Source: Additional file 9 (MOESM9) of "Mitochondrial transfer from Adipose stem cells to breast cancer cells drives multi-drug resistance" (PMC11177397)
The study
The authors ask whether human adipose stem cells pass mitochondria to breast cancer cells, and what the acquired mitochondria do to metabolism and drug response. In "MitoCeption" (MCP), mitochondria isolated from adipose stem cells are added directly to cancer cells.

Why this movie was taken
It appears to belong to the digital holographic (Holomonitor M4) dose-response assay. Cultured human cells, probably MDA-MB-231 (1 µM doxorubicin) but possibly MCF-7 (2 µM), were filmed with or without prior MCP, in normoxia or in hypoxia (chemically induced with cobalt chloride). Which condition this file shows is not stated. Imaging is label-free: one tilted 3D view, with colour and relief giving height from -1.3 µm (pale) through pink and dark blue to cyan and white (13.2 µm). Scale bar 100 µm. No clock is printed; the methods state hourly images for 24 h, and the file has 26 frames.

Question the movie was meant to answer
How do cell number, area covered and cell shape change, if at all, over a day in doxorubicin?

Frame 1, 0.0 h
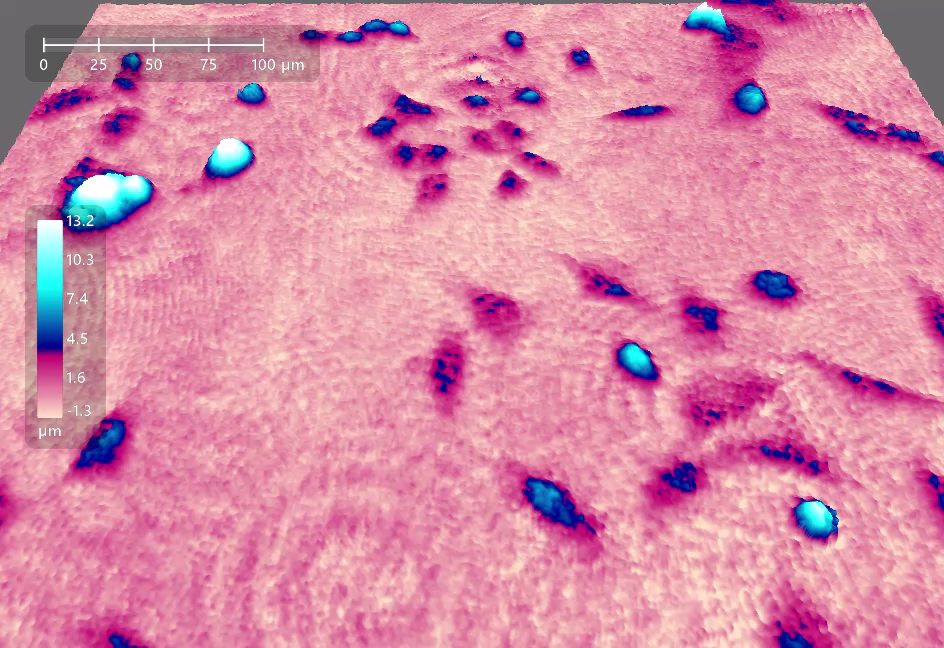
These are human breast cancer cells attached to the culture surface, mapped by the optical delay each adds to light; apparent height therefore reflects both thickness and how densely the cell is packed. An adherent cancer cell normally spreads by pushing out actin-rich lamellae anchored by adhesions, and rounds up when it divides, detaches or dies. Doxorubicin intercalates into DNA and traps topoisomerase II, so breaks accumulate and cells typically arrest over many hours before some die; it also promotes oxidative stress, including in mitochondria. The experiment asks whether stem-cell mitochondria alter that response, perhaps by supplying ATP for repair or drug efflux, although this file's condition is unknown.

At the start the culture is sparse: roughly fifty cells cover only about an eighth of the visible substrate. Most are attached and spread: spindle-shaped or polygonal, with a raised body of about 3–5 µm, probably over the nucleus, and thin margins. Their mostly separate, elongated shapes suit mesenchymal MDA-MB-231 better than MCF-7, which usually forms cohesive islands. A minority are compact and around 8–13 µm tall, including a lobed mass that may be two or more adjoining cells. These could be mitotic, poorly attached or dying; one frame cannot separate these, but respreading, division or fragmentation later would.

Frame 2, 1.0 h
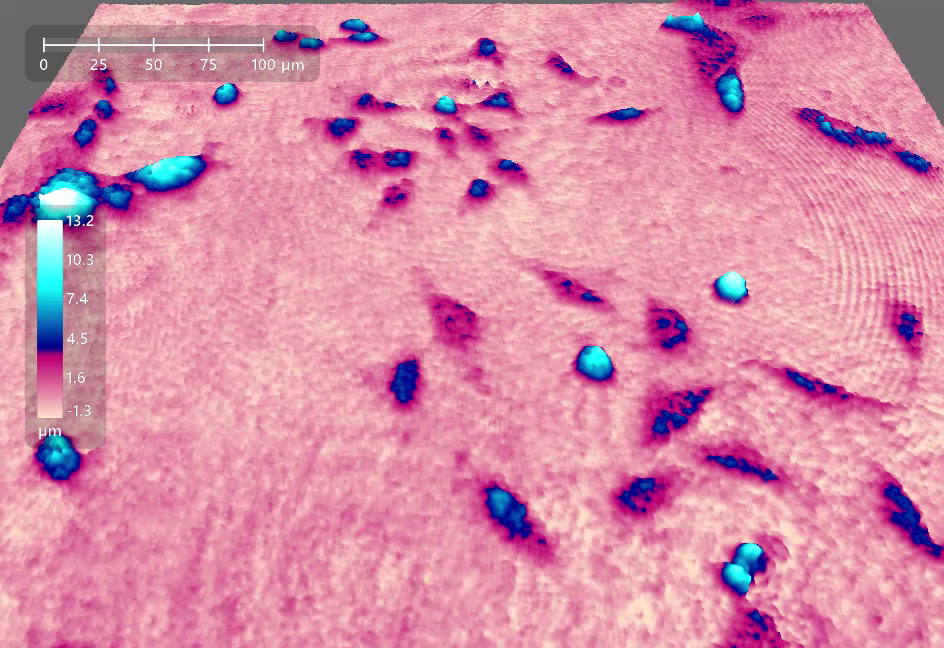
At least one cell still appears to be dividing, so any doxorubicin present has not yet shut down mitosis. The tall sphere near the lower right is now two adjoining, similar-sized domes, as expected if an actomyosin ring has pinched it into daughters. Apoptotic fragmentation is less likely given their equal size; respreading would settle it. Higher up, an oval cell about 5 µm tall has become a compact dome roughly twice that height. It is probably entering mitosis, when adhesions loosen and cortical tension and osmotic pressure round the cell, though detachment or early death could look the same. Cells already past the G2 checkpoint can often divide before DNA damage halts others.

Some tall cells at upper left were evidently viable: one has stretched into a spindle, and the lobed mass has opened into a tall centre flanked by lower bodies, supporting several adjoining cells. Most spread cells keep their shape; their shared displacement is field drift, not migration.

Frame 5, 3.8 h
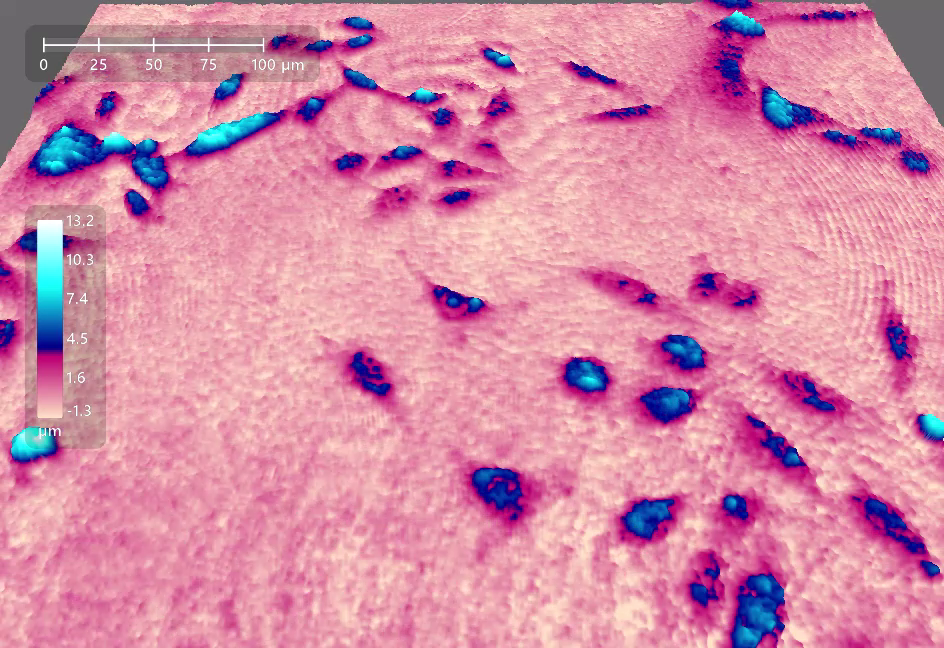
The culture is still completing mitosis, with no clear cell fragmentation nearly four hours in. The lower-right doublet has separated into two low, spreading cells, confirming division: the daughters are rebuilding adhesions and lamellae as mitotic cortical tension falls. A tall dome farther up also split into two similar bodies within an hour, and these have flattened side by side to about 3–5 µm. Beside the large upper-left cell, a sphere about 13 µm tall and a bent neighbour at 2.9 h are replaced by four bodies at 3.8 h; one or two further divisions are likely, although overlapping cells moving apart could look the same. Dividing cells had probably passed the G2 checkpoint before enough DNA damage accumulated to stop them, although a no-drug condition would look the same.

Another dome, near the second dividing pair, behaved differently, staying compact for about two hours and then lowering and widening as one body. It may have aborted mitosis, or merely contracted and respread. Several spread cells have thickened to about 6–8 µm, and one rounded and partly relaxed again, so rounding here is not necessarily mitosis or death.

Motility also persists: at upper right, a cell left its neighbour and reached an adjacent chain, moving beyond the shared drift. At upper left, the long spindle extended further, which requires working actomyosin and adhesions.

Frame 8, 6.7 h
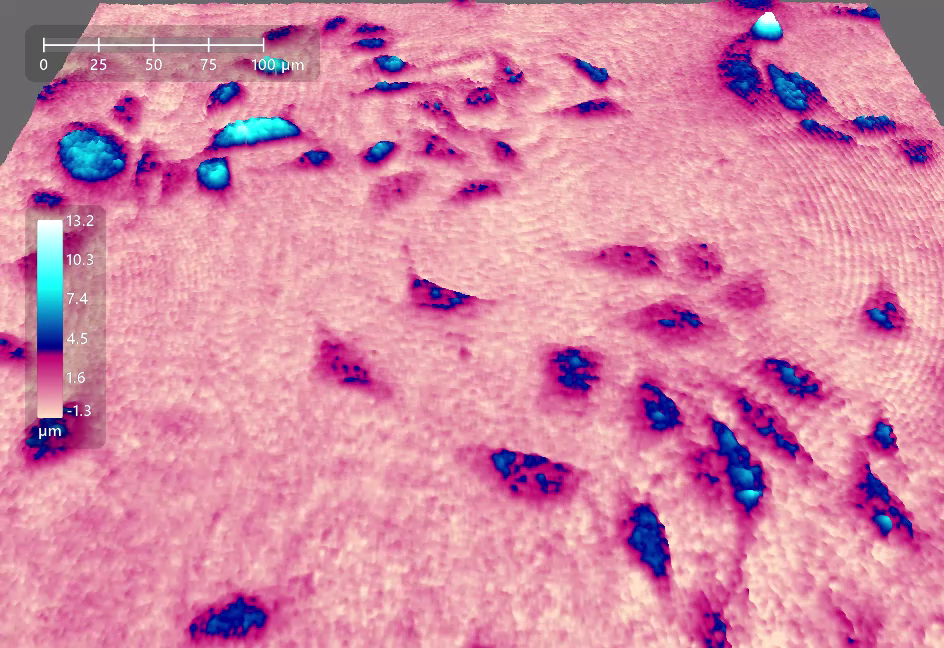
The culture stays attached and motile nearly seven hours in, but I see no new division clearly completed. Its best migrant is the tall cell at lower right: it elongates, advances well past its neighbours toward a small cell, and leaves a thin tail. That suits front-led mesenchymal crawling, with actin pushing the leading edge while rear adhesions release slowly. The small cell spreads thin beside it.

Two rounded cells, at the left and right edges, lower again without evident splitting or fragmentation, so they were probably reversibly contracted, although daughters lying close together could be missed. The low pair above the central group thins further and moves apart, consistent with interphase spreading.

At upper left, the long spindle shortens and thickens while a nearby cell rounds up; the large neighbour now forms one broad dome, possibly an enlarged or multinucleate cell. At upper right, a cell stays above about 10 µm for some two hours. Prolonged mitosis and early death both remain possible, and neither identifies doxorubicin.

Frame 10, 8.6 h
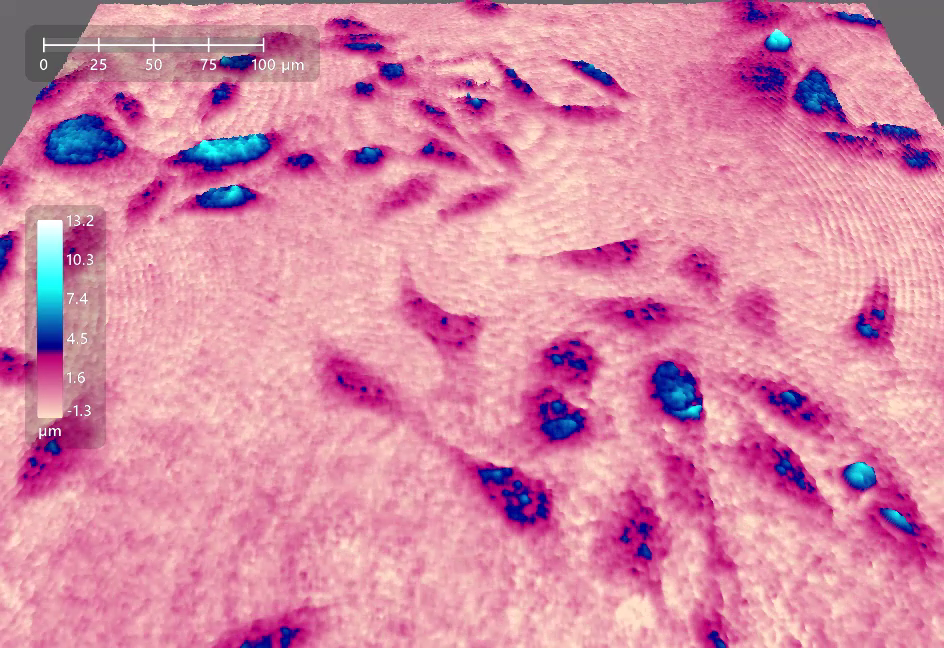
The culture is still mostly spreading and crawling at 8.6 h, with no clear sign of death. The lower-right migrant first stretches into a narrow spindle, then appears to gather into a compact oval body well ahead of its long, thin tail. That fits a front that advances first, followed by actomyosin pulling the body forward while old rear adhesions hold. To its left, two low bodies now sit close together. The neighbour probably crawled there, but hourly sampling cannot exclude a division.

At upper left, the rounded cell relaxes into a single tapered spindle within an hour, so its rounding was reversible and not a completed division. The large dome also lowers, and several central cells thin, consistent with stronger adhesion and spreading. The small right-edge cell that had just relaxed rounds up again to roughly 8 µm, so one cell can contract more than once. Beside it, a broad, thin cell carries a smooth, dense body about 8–10 µm across and 7–8 µm high. It could be a small rounded cell or dead remnant lying on or engulfed by the flat cell, or a dense inclusion; label-free imaging cannot tell.

The upper-right tall cell remains rounded after about four hours and is now smaller, without visible daughters. Mitotic arrest or early death now looks more likely than normal mitosis, but one cell cannot implicate doxorubicin.

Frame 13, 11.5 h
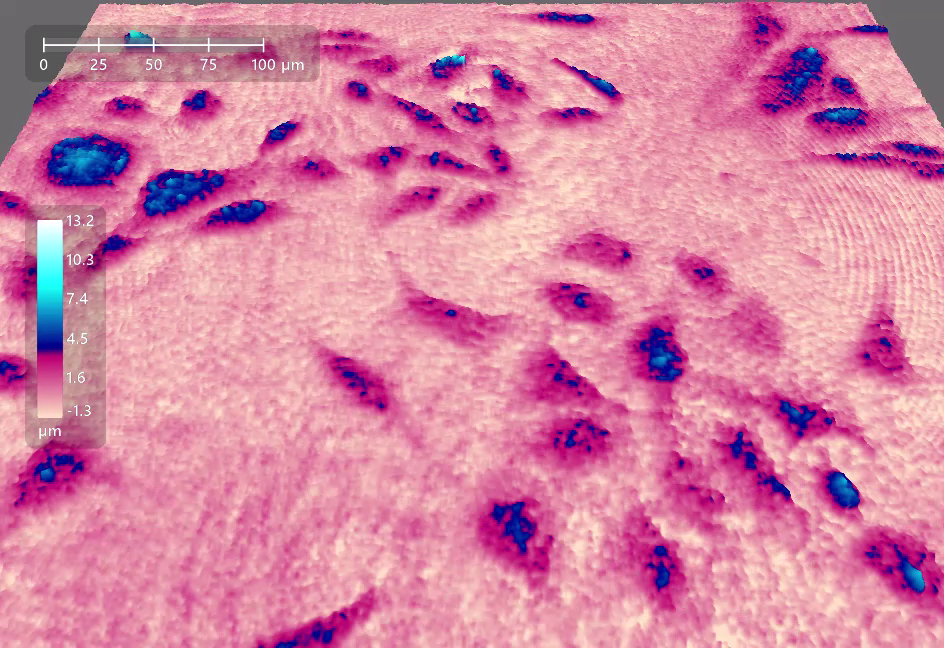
The population still puts its effort into spreading and crawling at 11.5 h, and no death is evident. Centrally, the paired cells flatten from about 5–6 µm to 2–4 µm as they spread, while a cell just above them crosses open substrate. The lower-right migrant also advances and thins. A low body persists separately behind it, so part of what I called its tail was probably another thin cell.

The upper-right rounded cell meets its neighbour and its peak disappears as the joined profile broadens. Respreading now seems more likely than death, although engulfment or overlap is possible. Nearby, one thick cell becomes two unequal bodies: division or separation of overlapping cells.

At upper left, a tall mass peaks at 9.6 h, then drops, with a small body appearing beside it; this too could be unequal division or cells parting. The large dome persists undivided, consistent with polyploidy but not proof. A lower-right cell relaxes, then compacts again without daughters, suggesting fluctuating contractility.

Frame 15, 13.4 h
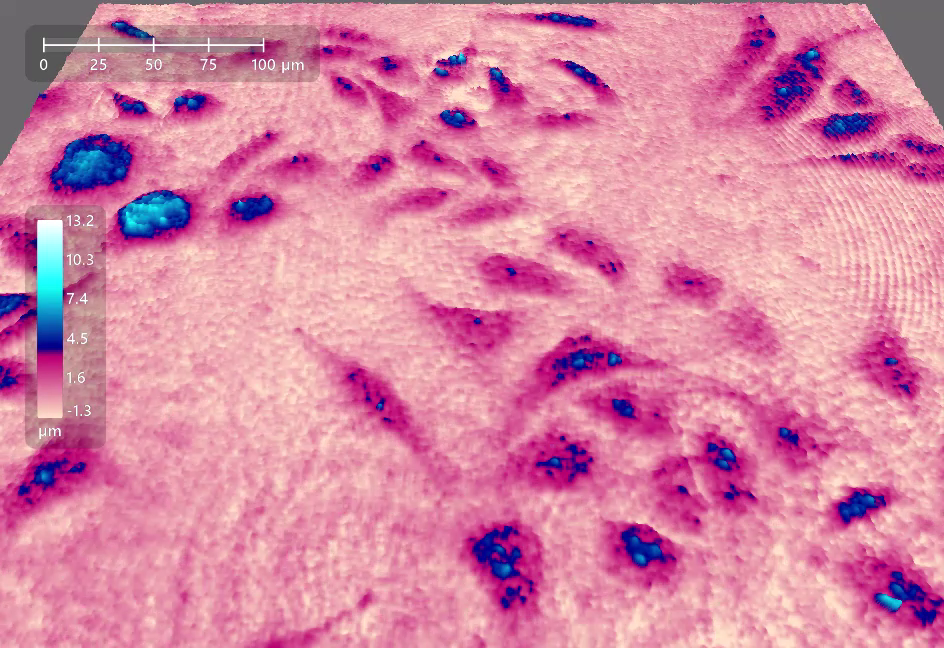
The cells are still remodelling their adhesions and cortex at 13.4 h, with no completed division or clear death. In the central-right group, the earlier lower-right migrant, now a compact cell about 5–6 µm tall, moves on toward the upper left and becomes a crescent, with a broad convex front and thin arms drawn out behind its flanks. That shape suits an actin-driven lamella advancing while side and rear adhesions still hold. Beyond the drift it has kept up very roughly 10–25 µm per hour since about 5 h, so its motility machinery is well supplied with energy. The central spindle also lengthens at both ends, so contractile and adhesive machinery still works.

At upper left, the broad cell beside the large dome still trails a thin extension toward the cells on its inner side at 12.5 h; by 13.4 h it has lost this and gathered into a smooth body about 7–8 µm tall. Mitotic entry is plausible, but rounding has often reversed in this culture, and contraction or early death would look similar. The large dome remains undivided.

The compact lower-right cell, the one that came in rounded at the right edge, peaks again near 8 µm at 12.5 h, then lowers and widens without visible daughters, favouring reversible contraction over division. The smooth dense body persists in the flat cell below it. None of this identifies doxorubicin.

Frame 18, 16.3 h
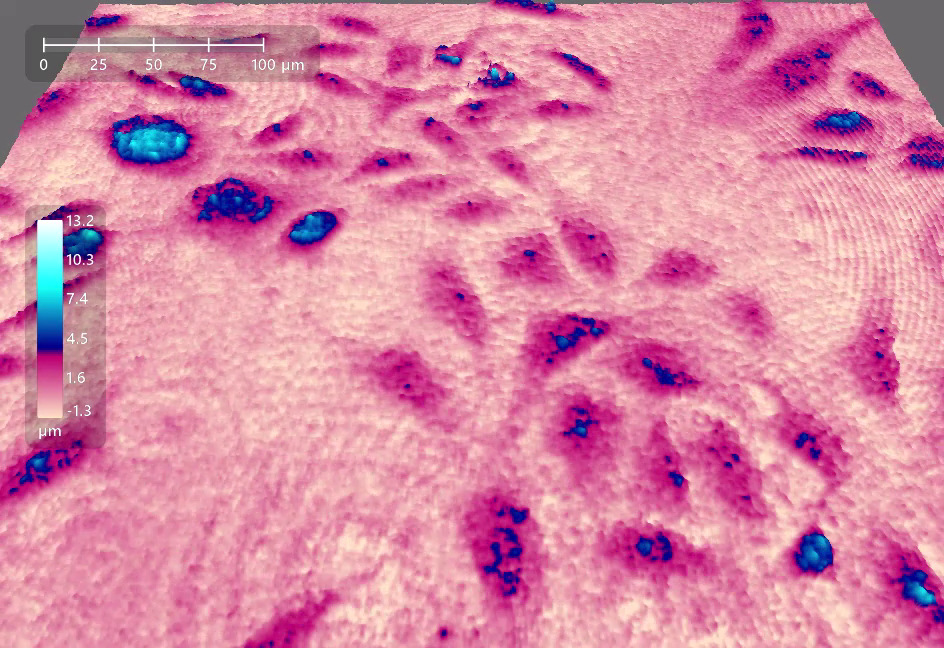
The upper-left cells keep cycling between contraction and spreading while they crawl, and still complete no visible division. The smooth body next to the large dome drops within an hour, then spreads to a ragged profile of about 3–5 µm by 16.3 h, without visible daughters. My suggestion that it was entering mitosis now looks less likely than reversible contraction, though mitotic slippage (exit without division) is possible. It, the large dome and a smaller neighbour shift some 30–45 µm toward the central cells, well beyond the background drift. That neighbour becomes compact and taller, while the dome remains undivided.

In the central-right group, the crescent cell loses its arms and gathers into a compact wedge, as expected when lagging adhesions release and myosin retracts the flanks and rear; its advance slows to a few micrometres per hour. Cells below it flatten, consistent with renewed spreading.

At lower right, the same cell that had repeatedly rounded first elongates, then rounds into a sphere about 6–7 µm tall by 16.3 h. Its height has now peaked near 4.8, 8.6, 12.5 and 16.3 h, about every four hours and lower each time. That pattern points to recurrent cortical contraction more than to mitosis or death, although hourly frames cannot fix the rhythm. Sustained motility argues against widespread toxicity so far.

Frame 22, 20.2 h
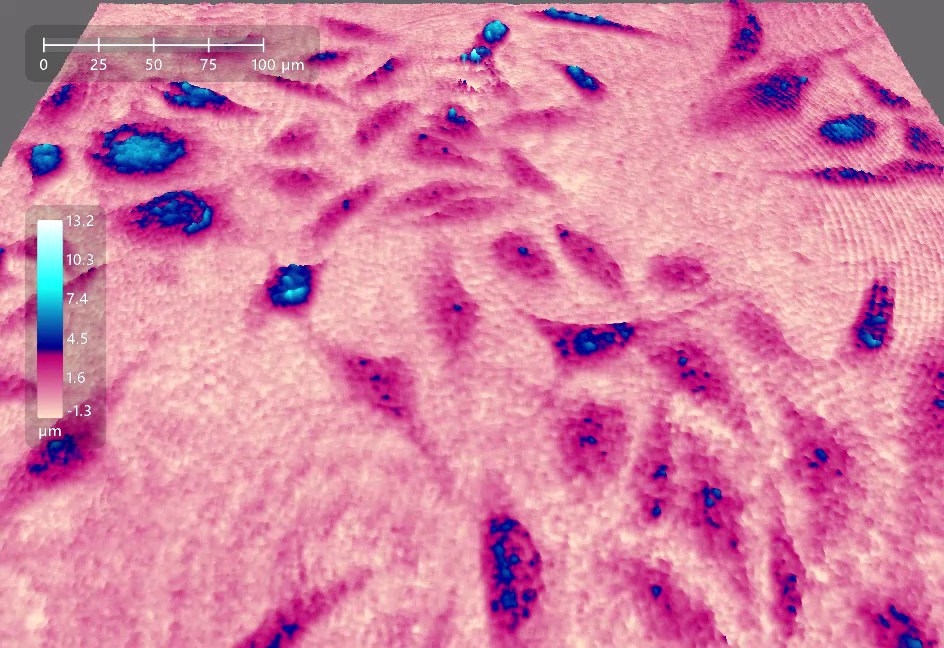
The cells remain contractile and mobile at 20.2 h, and I still see no clearly completed division. The lower-right sphere lowers within an hour and becomes a thin spindle without visible daughters, again reversing its contraction. Near it, the smooth dense body still sits in its flat cell at about 8–10 µm tall until that cell starts to leave the field. It has been there for well over twelve hours, so the host carries it without visible harm.

The central-right wedge cell first draws out a long rear arm, then, by 19.2–20.2 h, replaces it with thin arms on either side. It is probably reorienting its front–rear axis, building new adhesions while myosin retracts the old rear. The compact upper-left cell likewise grows a tapered tail, then largely withdraws it and gathers into a block about 6–8 µm tall, while its broad neighbour moves the other way. The large dome widens and a low pocket opens in its rim, perhaps a vacuole or thinned lamella; it stays undivided.

Near the far edge, one cell has rounded smoothly. The jagged peaks beside it arise where cells cross a patch of optical interference present from the start, so they do not indicate death. The apparent lull in division would fit DNA-damage arrest, but sparse sampling and the unknown condition leave this unproven.

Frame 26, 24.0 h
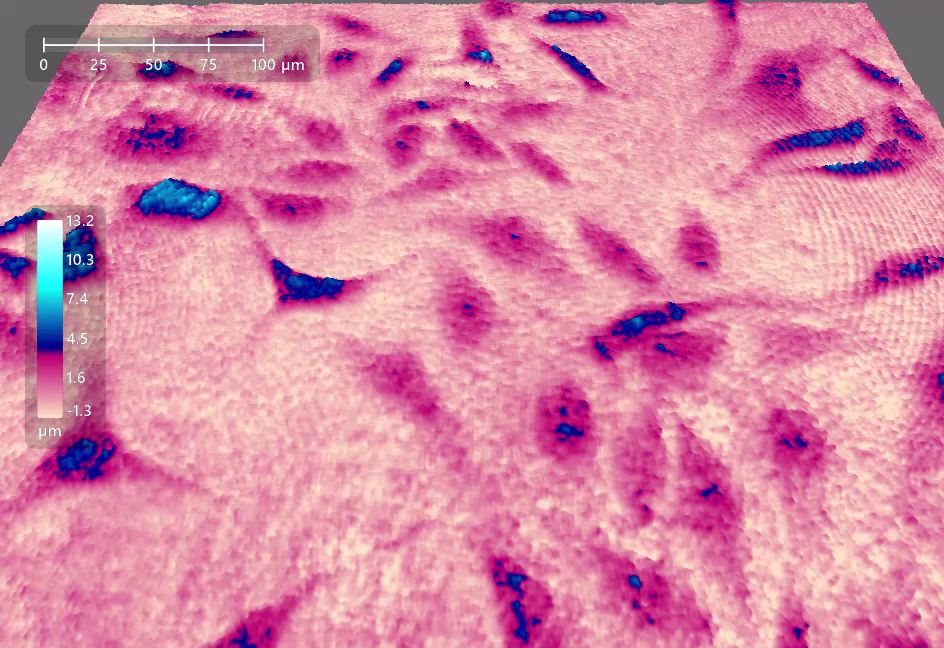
At the end of the day the culture is still attached and motile, with most cells spread thin. The large dome flattens from a typical 4–6 µm to 3–4 µm without dividing, with most of the drop in the first hour or two, so it is alive enough to spread, and polyploidy remains only a guess. Its neighbour does the opposite, gathering into a compact body about 6–8 µm tall, probably another contraction.

The block-like cell lowers, extends opposite arms, then withdraws one and grows another toward its neighbours, as if competing protrusions are resetting its polarity. The central-right wedge similarly becomes a spindle.

Near the upper-left edge, a tapered cell resolves into two bodies, briefly joined by a thin strand. Two separate bodies lay there at 19.2 h before overlapping, and neither rounded, so these are probably two cells parting and not a division. The smoothly rounded far-edge cell spreads low again within an hour, so it was alive and contracting.

Scarce division without obvious killing fits doxorubicin-induced arrest, but without a control, neither the drug nor transferred mitochondria can be credited.

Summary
These adherent breast cancer cells, probably MDA-MB-231, balance two forces: actin-driven lamellae and adhesions spread them, while cortical actomyosin gathers them up. At 0 h about fifty cells are attached and several stand 8–13 µm tall. Two rounded cells split into similar bodies that flatten by 3.8 h, and upper-left cells become more numerous at the same time, probably by one or two further divisions, so mitosis was possible early. No later division is convincing. Later rounding mostly reversed without daughters: one small cell at right and lower right rounded near 4.8, 8.6, 12.5 and 16.3 h and became a thin spindle, and an upper-left cell gathered, then respread. One lower-right cell crawled across the central-right group until about 13 h, became a crescent and a wedge, then slowed and swapped protrusions. A smooth dense body stayed in one flat lower-right cell from about 5–7 h until it left the field near 21 h. The large upper-left dome persisted undivided and finally flattened. I saw no clear fragmentation or lasting detachment. Doxorubicin is known to cause DNA breaks and arrest, which could explain scarce division, but this movie cannot show that.

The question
Partly. Cell number rises slightly, from about fifty to the mid-fifties by eye; most of the rise comes in the first four hours, with early divisions, and then it levels off. Cells crossing the field edge prevent a firm count. Death is never clear. Covered area rises from about 13% to 18% of the visible substrate by 9–11 h and then stays near 16–18%, while the mean optical height of the covered area falls from about 3.4 to 2.6 µm. These are approximate because the view is tilted, but spreading contributes at least as much as proliferation. Compact, tall cells give way to thin polygons and spindles. The paper's three similar companion movies, whose conditions are also unlabelled, thin and spread too, so these trends may not be specific to one treatment. Whether doxorubicin, hypoxia or transferred mitochondria cause any of this is unanswered.

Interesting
1. Cells repeatedly round and respread without visible division, one of them about every four hours and less strongly each time. This could be fluctuating RhoA–myosin contractility or, less likely, mitotic slippage, which MDA-MB-231 cells show days after low-dose doxorubicin [PMC7215480]. I am confident of the reversals, not the rhythm or cause. Test with a histone reporter, FUCCI and minute-scale imaging, with or without a ROCK inhibitor.

2. The large upper-left dome stays undivided, then flattens from about 4–6 to 3–4 µm between 20.2 and 24 h. It might be a polyploid giant cancer cell, a type linked elsewhere to drug tolerance, or several adjoining cells. Confidence in polyploidy is low. Test with membrane and DNA stains, then follow its progeny.

3. The smooth dense body, about 8–10 µm across, might be an engulfed or adhering cell, a dead remnant or an inclusion. I am confident that it persists, not of its identity. Test with membrane, DNA and lysosome dyes and a caspase reporter.

4. Cells thin and broaden mainly in the first half of the day. Recovery of adhesion after plating or treatment fits this timing better than senescence, whose flattened shape was reported in these cells after low-dose doxorubicin [PMC6429443], with markers assayed after three days; lower optical density could also reduce apparent height. Test by measuring area and phase volume against untreated controls, with focal-adhesion imaging and p21 over several days.

